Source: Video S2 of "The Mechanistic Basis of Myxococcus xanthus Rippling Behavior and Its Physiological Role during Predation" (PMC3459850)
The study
The authors combine an agent-based computer model with time-lapse microscopy to study how individual M. xanthus cells, which glide along their long axis and periodically reverse, give rise to population-scale patterns when the bacteria prey on E. coli.

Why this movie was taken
To follow single cells and local cell density together. Wild-type M. xanthus (DK1622, unlabelled) is mixed with about 0.5% of a GFP-expressing strain (Mx477, PpilA:GFP) and filmed with E. coli prey on nutrient agar (half-strength CTT, 1.5% agar, 28–30°C). Single panel: DIC in grey shows the whole population; GFP fluorescence, false-coloured green, marks the sparse labelled cells. The paper does not explain the diffuse green background. One frame per minute, about 140 frames; the caption says about 2.5 h. A clock in the first frame reads 00:02:13 (format not stated). Scale bar 50 µm.

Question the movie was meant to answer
How is cell density arranged over the field and does it change with time, and how do individual labelled cells move relative to it?

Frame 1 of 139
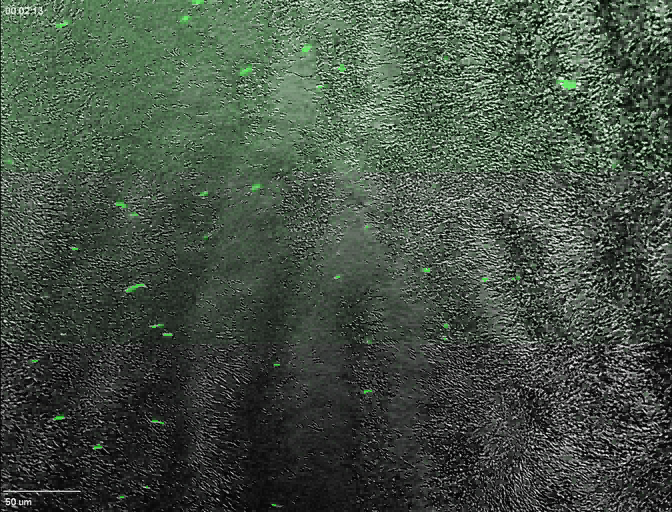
Myxococcus xanthus hunts as a crowd of rods feeding on E. coli, which it lyses largely on contact (PMC8460266). From other work, each cell glides along its long axis using surface adhesion complexes (A-motility) and polar type IV pili (S-motility). The Frz pathway sets how often it swaps leading and trailing poles, typically every several minutes. When dense, aligned cells also reverse on meeting oncoming neighbours, their reversals can synchronise into travelling crests called ripples, which lysed prey material promotes. The movie tests this by pairing the density of the whole population, seen in DIC, with the paths of sparse cells marked by PpilA-driven GFP, which here serves as a tracer of position.

The population is already packed and locally ordered: rods cover nearly the whole field, and most labelled cells lie along roughly one common axis. Broad bands of differing texture cross that axis, about 65–70 µm apart where clearest, as expected if ripple crests have formed, although uneven focus or thickness could contribute. At one lower corner the rods fan around a point, perhaps an early local gathering. Prey cannot be told apart from predators here. The diffuse GFP-channel haze has blocky, straight edges, so I would not read it as density. One frame cannot show whether the bands travel or cells reverse.

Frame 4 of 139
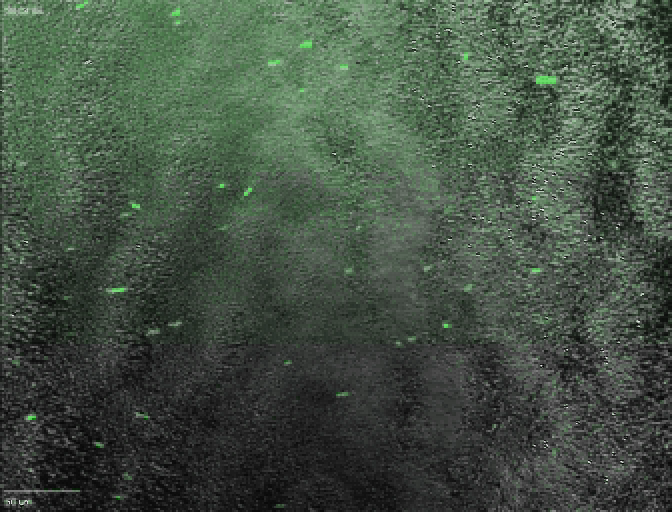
Individual cells are gliding steadily through the packed population while its large-scale pattern largely persists. Clearly tracked cells travel roughly 10–20 µm in about three minutes, or 4–6 µm/min, along their long axes. They go both ways: the brightest cell, near the top, and a long one on the opposite side of the field move one way, while others move the opposite way. Two almost touching neighbours end up separating in opposite directions, so the shared alignment is an axis without a shared heading. That is the mixed traffic in which ripple models place their reversals.

At least two labelled cells advance about 5 µm and then back up, probably reversals at the short end of Frz-controlled timing, although collisions or stalling could look similar. One mid-field cell barely moves. The crosswise bands shift and change outline, but compression blurs the DIC too much to say whether crests are travelling.

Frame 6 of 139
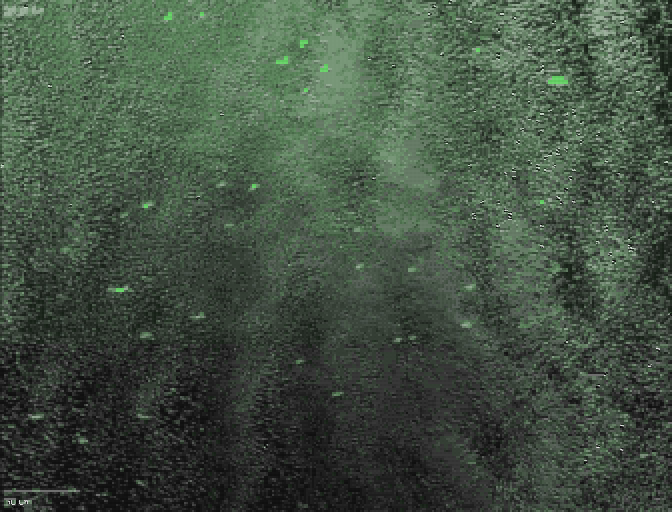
The population's crosswise bands fade and start to re-form within two minutes, the first sign that they are moving. Near the brightest cell their contrast roughly halves after one minute, then recovers with dark bands close to where pale ones had been. Opposing density waves passing through each other would do this. Lower on the same bands, however, one dark band simply shifts inward by about 16 µm (8 µm/min), close to cell speed, as a single travelling wave would. Focus and compression could mimic part of either, and dark DIC contrast need not mean low density.

The labelled cells still move both ways. The brightest cell has reversed: after gliding inward about 14 µm, it now runs outward about 8 µm, against that dark band, having turned as the bands blurred. Another cell near the same field edge covers about 13 µm inward. The fastest cells approach 8 µm/min, and two pairs of neighbours keep separating. Several others barely move, perhaps stalled in traffic or pausing around a reversal. Two mid-field cells are closing head-on, a possible test of contact-induced reversal. One labelled cell fades out, possibly beneath its neighbours, so its path is lost.

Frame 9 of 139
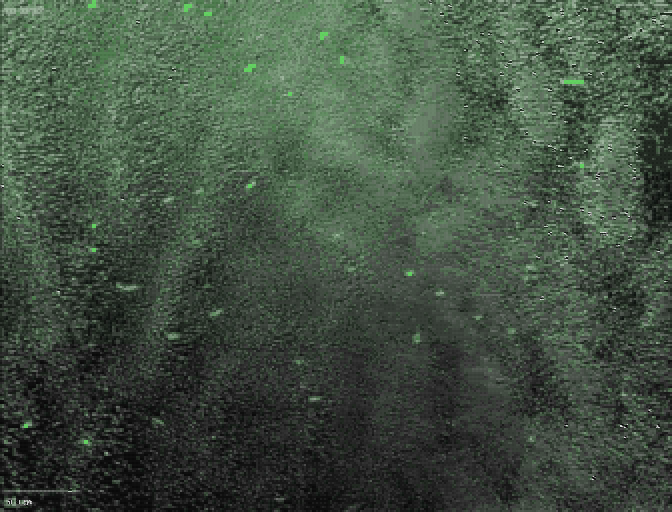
The population now shows the pattern expected of two ripple sets running into each other. Near the brightest cell the bands are sharp again, about 60 µm apart, but dark and pale places are exchanged relative to about five minutes earlier. Equal, opposing waves would do this when their crests coincide, pass apart and coincide again half a spacing away. Movement one way is still visible within it: the nearest dark band shifts inward about 9 µm, and a labelled cell keeps pace with its pale neighbouring band at about 3–4 µm/min. Mid-field, a pale band seems to drift the other way, though compression makes this uncertain.

The brightest cell glides outward for about 10 µm, then stops beside the dark band at the sharpest stage; a stall or pre-reversal pause would look alike. Cells still run both ways, the fastest steady one at 7 µm/min. Another near the lower field edge advances about 5 µm, then backs up about 12 µm, a probable reversal, while a neighbour shifts from rest to nearly 10 µm/min. The head-on pair merges into one spot without visibly separating, so whether contact triggered reversal remains unresolved.

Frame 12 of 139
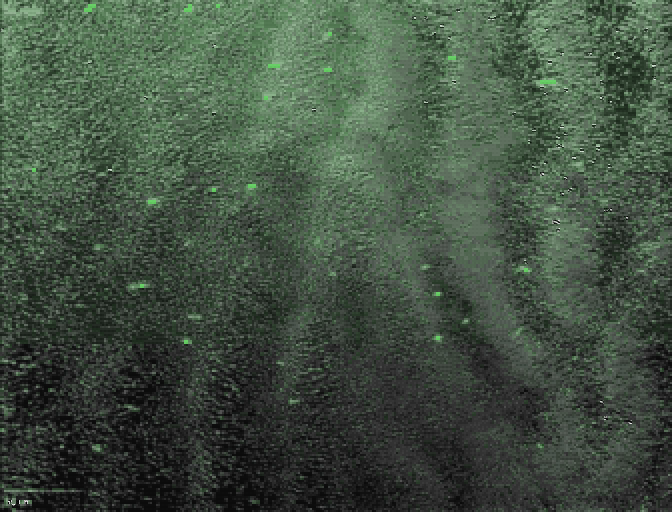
The brightest cell has reversed again, which settles what its pause was: this is its second turn in about four minutes. Having run outward, it now glides inward for about 17 µm, near 6 µm/min. The dark band beyond it moves the same way by roughly 20 µm, around 7 µm/min. Reversing on meeting an oncoming crest is what ripple models predict, though a reversal timed by the cell's own Frz clock could coincide.

Over these minutes the bands blur and sharpen once more, and dark and pale places return to those of about ten minutes ago, a full cycle of opposing crests.

Elsewhere opposing traffic does not always trigger reversal: two labelled cells in the upper part of the field pass each other in lanes about 20 µm apart, each covering about 15 µm, so any signal probably needs closer contact. Further in, two neighbours in lanes under 10 µm apart show the opposite outcome. They had been closing from nearly 40 µm, come within about 14 µm, then turn in the same minute and run apart by about 13 µm each, at up to 8 µm/min. This is a paired reversal, probably triggered by contact with cells between them, since the labelled pair never quite touch.

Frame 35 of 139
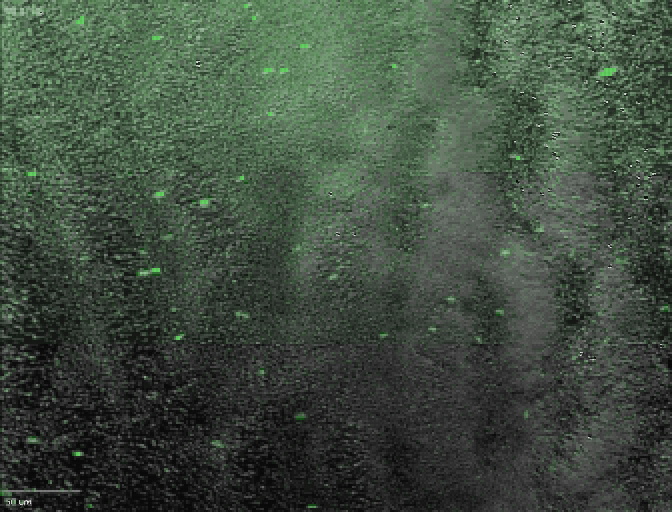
The population ripples as two near-equal sets of crests running into each other, and some cells turn back where they meet. On the side with the brightest cell, bands about 65 µm apart sharpen, blur, then sharpen about six minutes later with dark and pale places exchanged. Outward and inward waves there are nearly equal in strength, each travelling at about 6 µm/min, close to cell speed. DIC contrast still only approximates density, and compression may add to the blurring.

The labelled cells fit, though not crest by crest. The brightest cell turns soon after the interval opens, then makes one long outward run of about 73 µm, longer than a band spacing, so it passed opposing crests without turning. About two minutes of filming are missing within this run. It turns as the bands are just past their sharpest, and returns about 25 µm. A cell further in, running oppositely, turns within about the same minute (22 µm, then about 19 µm back). A third reverses twice, roughly 8–9 minutes apart. Contact at colliding crests probably resets their Frz clocks together, but similar internal timing could contribute. Other cells turn minutes later, so synchrony is local. The bands persist without obvious net gathering.

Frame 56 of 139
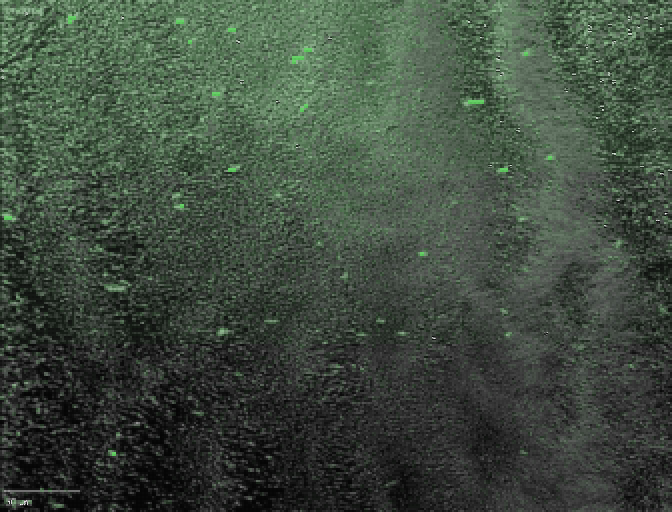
The population still ripples without visible net gathering. Its crosswise bands remain several tens of micrometres apart, and they sharpen and fade repeatedly across the middle of the field. In the upper middle, crests travelling outward are now stronger than those travelling inward, while both remain present.

Run lengths are less uniform than the earlier turns suggested. The brightest cell glides inward almost without pause for about 100 µm, at about 5 µm/min, apart from a break of about two minutes in filming. With the inward run already under way when this interval began, it covers about 125 µm in roughly 26 minutes. It therefore passes several oncoming crests without turning, perhaps because its Frz clock is still refractory or contact is only sometimes effective. It then turns close to when nearby bands are sharpest, and moves back out about 12 µm.

A neighbour turns outward about four minutes before the brightest cell does, covers roughly 17 µm, then steps back. A third hesitates, then resumes inward. Nearby reversals are therefore only loosely synchronised, and cells shuttle while the pattern persists.

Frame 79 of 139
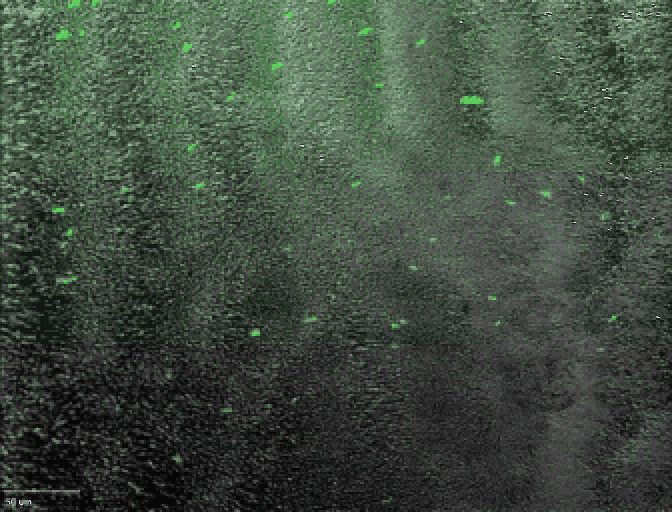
The population is still rippling, but the balance between the two sets of crests differs from place to place. Across the middle rows toward the outer edge, they stay equal: bands about 65–75 µm apart blur, then reappear six to seven minutes later with pale and dark places exchanged. Half a spacing in that time is 5–6 µm/min, close to cell speed. Higher up, around the brightest cell, outward crests are about twice as strong as inward ones, so bands there travel outward and keep more contrast. This probably explains why the upper part of a band can be sharp while the part below is blurred.

The brightest cell first finishes an inward run, then glides outward with these stronger crests for about 55 µm in ten minutes, pauses, and returns about 23 µm. A neighbour turns slightly earlier (21 µm out, 36 µm back), and another turns two minutes later after about 35 µm. The neighbours' runs are near half a spacing, as expected if colliding crests turn cells back, probably through contact acting on the Frz clock, though internal timing could match. The brightest cell's longer run shows that it need not turn at every meeting.

It ends within a few micrometres of its place 23 frames ago, so cells shuttle without net gathering.

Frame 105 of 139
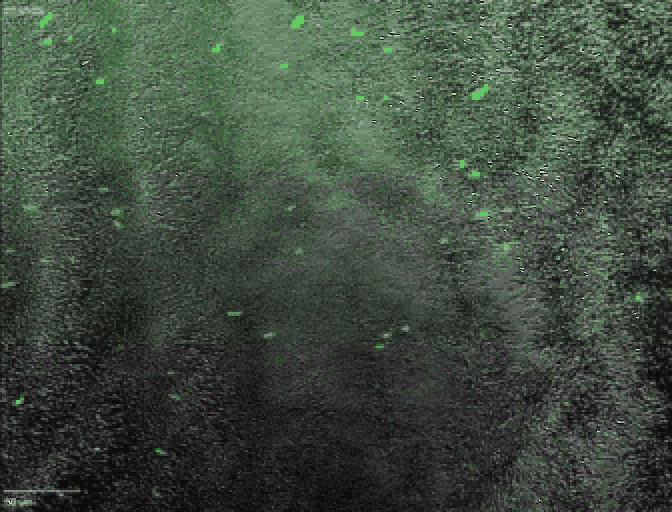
The population is still rippling, with no lasting gathering or change in its shared cell axis. Toward the outer edge, crests about 70 µm apart sharpen out of a blurred state, run the full height of the field at their sharpest, then dissolve again, as expected when opposing crests coincide and then pass apart. Outward crests remain the stronger set in the upper middle.

The brightest cell first glides inward about 63 µm, against those stronger crests, turns, then runs outward with them for about 76 µm, near 5 µm/min. Cells nearer the outer edge run inward through much of that outward run, so not every cell takes part. The brightest cell steps back about 8 µm in the final minute, a new reversal just after the bands are sharpest. Several neighbours, some about one band spacing further in, also turn from outward to inward within the last one or two minutes. This is the best local synchrony so far, as expected if the same crest meeting turns them, probably through contact acting on Frz timing.

The brightest cell ends about 5 µm from where this stretch began, again shuttling rather than migrating. About two minutes are missing at each of two points, where cells and bands jump, so I infer no speed across them.

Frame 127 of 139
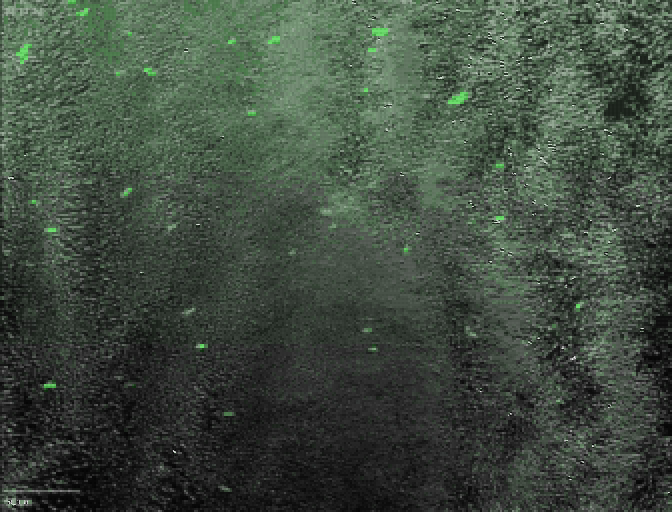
Neighbouring cells now turn back and forth together, in step with the ripples. The brightest cell reverses about every four to six minutes: about 21 µm inward, 24 µm outward, 32 µm inward, then outward and finally inward again by about 16 µm. Four labelled cells some 60 µm further in, about one band spacing away, turn outward within two minutes of it and then back again within about a minute of its next turn. Two of them stay within about a minute or two of it at the later turns as well. Half the band cycle is about six minutes, so cells in equivalent places in the pattern appear to be turned by successive crest meetings, although well-matched Frz clocks could look alike.

Not every cell follows. A neighbour nearer the lower middle keeps running inward through the outward turn for about 50 µm in all, and a cell nearer the outer edge runs inward about 18 µm. Refractoriness or chance contact probably filters the signal.

Crests some 65–70 µm apart sharpen across much of the field, then lose contrast within about three minutes, as expected when opposing crests coincide and pass apart. No mound or net drift follows: the brightest cell ends about 13 µm from its earlier position. About two minutes are missing late in this stretch, where all cells jump.

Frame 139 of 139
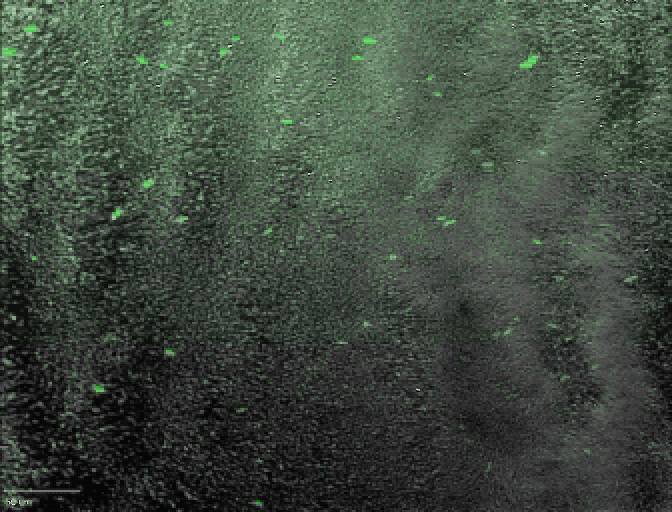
The population is still rippling as the movie ends, with the same cell axis and no obvious net gathering. Toward the outer edge, bands about 70 µm apart sharpen, blur, then sharpen some six minutes later with pale and dark places exchanged, before fading again. This repeats the pattern expected of opposing crests at about 5–6 µm/min.

The brightest cell turns as the bands sharpen, then glides outward about 50 µm in eleven minutes without an evident reversal, passing through the second sharpening. A pale crest, where resolvable, stays a similar distance ahead, so the cell probably travels with it. A distant cell near the opposite edge matches this run.

Two neighbours of the brightest cell run the other way, about 20 µm. The two cells further in that had been turning in step with it begin outward with it, but cover only 20–25 µm before turning inward around the second sharpening, while it carries on. Several other cells, some far across the field, also turn inward within about two minutes of them. Crest encounters therefore probably bias reversal without dictating it, perhaps because each cell's Frz clock differs in readiness. Throughout the movie, density is periodic and shifting, while tracked cells mainly shuttle within it.

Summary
*M. xanthus* cells stayed packed on one shared axis and rippled for the whole movie. Frames are one minute apart, with about two minutes missing after every 20 frames, so 139 frames span about 150 min. Each cell glides along its long axis, mostly at 4–8 µm/min, and sometimes reverses. Two sets of crests, at about 5–6.5 µm/min, run through each other.

Opposing crests were there from the start: within the first 12 minutes the bands blurred and sharpened with dark and pale places exchanged, then exchanged back. Bands about 60–75 µm apart repeated this every six minutes or so, a full cycle of about 12 min at one place. The two sets were not equal everywhere: in the upper middle, outward crests dominated for much of the movie.

Labelled cells mainly shuttled. The brightest cell ended about 25 µm from its start, although it had ranged over nearly 180 µm. Contact at crests probably biases Frz-controlled reversal, but no molecule was imaged here. No growing mound was seen, and prey killing could not be seen.

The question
The movie answers this largely for density and partly for cells. Density appears periodic, in bands crossing the cell axis, and it changes over minutes while the overall pattern persists. DIC contrast is only a proxy for density, since thickness and focus also affect it.

Labelled cells move both ways across the bands. From about frame 103, the brightest cell and neighbours about one band spacing away turned within a minute or two of each other, at intervals near half the band cycle. Earlier, the brightest cell ran about 73 µm and then about 125 µm without turning, past several oncoming crests. Counted over the whole field, reversals did not clearly follow band sharpness, so the link is local and a bias. Compression, sparse labels and the missing minutes limit it.

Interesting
1. Band timing at one place stays near 12 min, while the brightest cell turned every 4–6 min early and late but ran about 17 and 26 min in between. Many imperfect Frz clocks may together keep a steady rhythm. I am confident of the band rhythm, less of its cause. Tracking many labelled wild-type and *frz* mutant cells, with a pole marker such as RomR-GFP, would test it.

2. Around frames 61–80 the upper part of a band kept its contrast while the adjoining part blinked. Outward crests were about twice as strong as inward ones above, and equal below. An unequal mix travels and stays visible; an equal one sharpens and fades in place. I am fairly confident of the difference, not of why one direction wins locally. Uncompressed imaging with a uniform membrane stain, and counts of cells heading each way, would test it.

3. Cells fanned around a point at one lower corner in frame 1, and a small dark patch stayed near that site to the end. Rippling therefore did not obviously erase it. It may be a defect in cell alignment, a thickness difference or a stalled gathering. Confidence is low. Confocal thickness measurements, with and without prey, could separate these.

